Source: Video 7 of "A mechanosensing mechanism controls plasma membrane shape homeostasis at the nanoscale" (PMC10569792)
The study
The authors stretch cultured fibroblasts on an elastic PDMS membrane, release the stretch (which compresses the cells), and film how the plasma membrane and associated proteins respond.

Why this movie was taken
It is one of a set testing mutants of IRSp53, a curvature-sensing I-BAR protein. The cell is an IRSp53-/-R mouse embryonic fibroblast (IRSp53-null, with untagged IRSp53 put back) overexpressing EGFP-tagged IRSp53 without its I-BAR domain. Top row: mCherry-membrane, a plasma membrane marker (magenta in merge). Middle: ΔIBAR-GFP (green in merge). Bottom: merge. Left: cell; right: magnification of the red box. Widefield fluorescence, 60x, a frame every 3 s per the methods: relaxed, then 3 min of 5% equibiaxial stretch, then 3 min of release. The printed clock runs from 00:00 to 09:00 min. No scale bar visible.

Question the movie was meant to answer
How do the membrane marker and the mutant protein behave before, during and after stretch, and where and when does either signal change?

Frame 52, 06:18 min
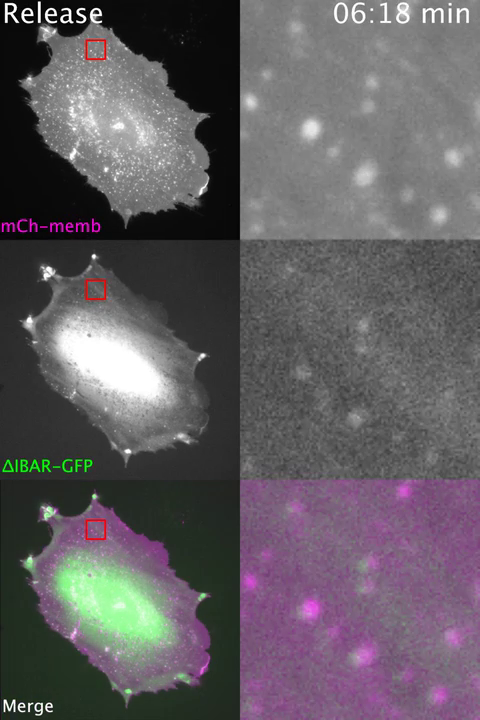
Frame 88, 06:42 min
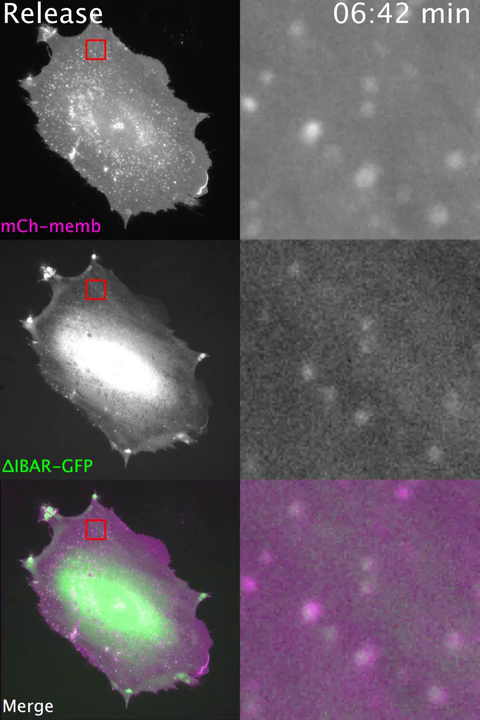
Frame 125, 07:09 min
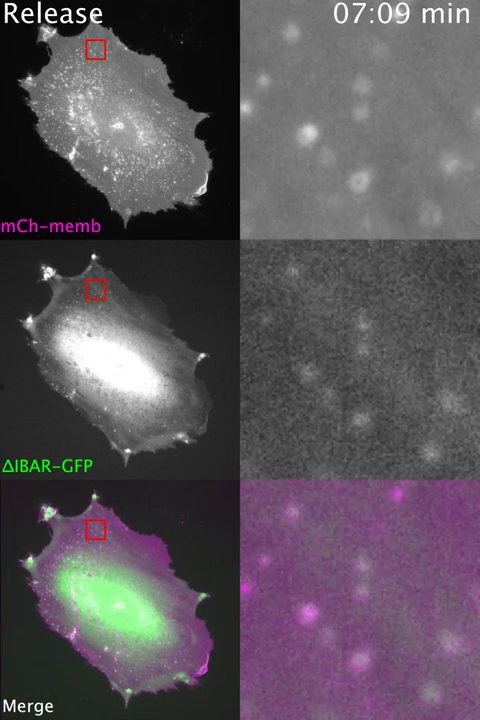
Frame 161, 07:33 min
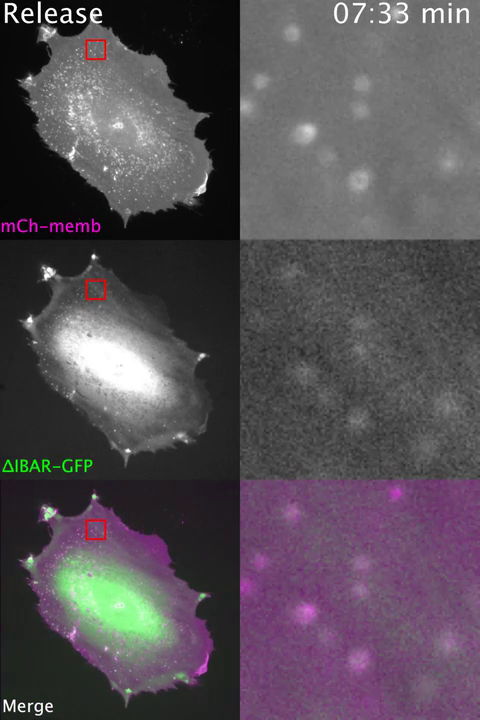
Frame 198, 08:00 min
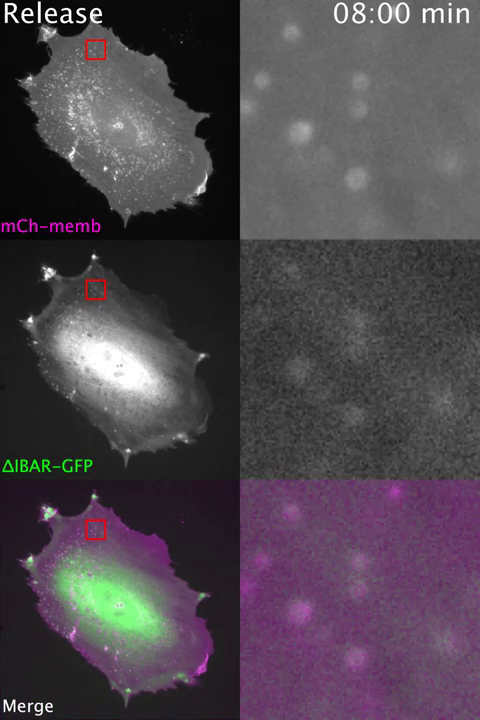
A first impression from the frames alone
Evaginations may clear as a slow front moving away from the spreading lobe. Seen: the lobe extends from about 06:18, and spots behind it are mostly gone by 06:42-07:09. In the magnified region, losses then run broadly from the lobe and cell-body side to the far side. The spot nearest the cell body is almost gone by 07:33, its neighbour is hazy by 08:00, and the close pair and the bud below the brightest one fade by 08:27-08:54. The brightest bud and those on its far side remain at 09:00. Order follows position better than initial brightness. Established: membrane flow and tension spread can be slow in adherent cells because the cortex anchors the membrane. Inference: the lobe acts as a local sink, and slack drains outward from it over minutes. This would turn the patchy clearance in the notes into a readout of membrane flow across a lamella. A focus tilt or cortical recovery starting near the cell body would give a similar order, and the faint bud beside the brightest one does not fit a perfectly clean front.

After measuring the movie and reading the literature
Membrane buds vanish first behind one spreading edge
In one stretched-and-released fibroblast, the small membrane buds disappeared about twice as fast in a roughly 30-micrometre patch behind one of its two spreading edges as in the rest of the cell, but no clearing front was seen to cross the cell and the cause was not tested.

When a stretched fibroblast is released, surplus membrane is stored in small buds that the cell then flattens. The first reader proposed that buds clear as a slow front moving away from a re-spreading lobe. The tests that this claim needs, and that could be run, came out against it: no ordered delay beyond about 60 px, a non-significant effect at the cell's second lobe (p=0.07), and no link around the perimeter between edge advance and bud loss (p=0.18-0.20). Neither of the two other movies with enough buds showed a link, and three could not be tested. The decisive tests, blocking or inducing a lobe, cannot be run on these files.

What is seen is narrower: a fast patch behind 1 of 2 lobes, in 1 of 6 cells. I aligned the stretched frame to the release frames and followed only spots new on release. Within 45 px of the upper-right lobe (about 29 um by the Fig. 3H bar) half of the contrast was gone at a median of 45 s, against about 110 s beyond 60 px (repeated). The difference held for dim, middling and bright buds. I chose the lobe after seeing the map, so these p values flatter it. Most vesicle-like spots present before release persisted in the patch, which argues against focus or bleaching, although 3 of 6 in one distance bin dimmed by half.

Inside the patch, loss was nearly synchronous, then slowed across 50-60 px. The magnified box sits on that border. There, brighter buds cleared from the lobe and body side outward (rho -0.53), but brightness predicted survival as well (0.52), and over all 24 spots it predicted better. The best-fitting single source lay near the cell centre.

The cause is untested. Lobe growth was visible at 18 s, before contrast fell at 27 s, so a short-range sink remains possible. But part of the fast zone borders an edge that did not move. The source paper shows, as cell averages, that active Rac1 hastens bud loss and Arp2/3 inhibition slows it, so a local Rac/Arp2/3 zone driving both lobe and flattening is my leading inference, somewhat below even odds. A regional difference unrelated to spreading is also open.

I found no spatial analysis in the parts of the source paper that I read; Figs 2 and 5 and some supplements were not viewed. Kosmalska and colleagues already suggested that a pushing lamellipodium re-stretches and flattens such folds. What is left as new is one mapped case in one cell.

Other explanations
1. Local membrane sink: the lobe pulls slack from buds within about 30 um (about 25%). For: lobe growth is visible at 18 s, before loss at 27 s; graded border at 50-60 px; position order among brighter buds in the box. Against: second lobe p=0.07; its retention at 60 s (0.66-0.72) matches non-spreading lower edges (0.68-0.71); perimeter p=0.18-0.20. In the CK-666 movie there was almost no edge advance (90th percentile 0.4 px) and 5 of 6 buds outlasted the movie, but this fits both the sink and explanation 1.
2. Cell-wide slow front from the lobe (about 3%). Against: no order beyond 60 px; best single source is near the cell centre.
3. Regional bud size, thickness or cortex difference unrelated to spreading (about 22%). For: one patch, one cell; no perimeter link. Against: holds after matching initial brightness (not a measure of bud size).
4. Focus tilt, bleaching or display scaling (about 5%). Against: vesicles in the patch persist; edge sharpness 0.26 early, 0.23 late. For: display brightness fell from 140 to 106 and 3 of 6 vesicles at 30-40 px fell below half.

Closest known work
PMC4490354 (Kosmalska 2015; passages opened), nearest. Same: stretch-release membrane reservoirs, actively resorbed; the authors propose that resorption "likely involves actin polymerization to push the lamellipodium and re-stretch and flatten the cell membrane", and that tension is released locally. Differs: no map of loss against a spreading edge in the passages read. Left as new: one cell in which bud lifetime was mapped and was short behind 1 of 2 lobes.
PMC10569792 (source; passages opened): Rac1 and Arp2/3 control resorption rate per cell; no spatial map found.
PMC12657936 (passages opened): adherent cells sustain tension gradients and branched actin raises tension; no buds or stretch release in the passages read.
PMC11580022 (abstract): tension propagates fast or slowly by cell type. PMC13279283 and PMC4900667 (abstracts): protrusion raises membrane tension.

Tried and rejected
Unregistered exclusion of old spots left 50 spots and rho 0.54 with lobe distance; registration left 120 and rho 0.29, so the first value was inflated. Distance to nearest lobe rho 0.40, nucleus 0.23, cell edge -0.20, brightness 0.18. Old spots also correlate weakly with lobe distance (rho 0.21, p=0.004), so part of the whole-cell trend is not specific to buds. Second-lobe, perimeter and other-movie tests gave no general link. Five of the literature searches looked for bud or fold lifetime against protrusion or tension and found no such map. The GFP channel was not used to time the patch.

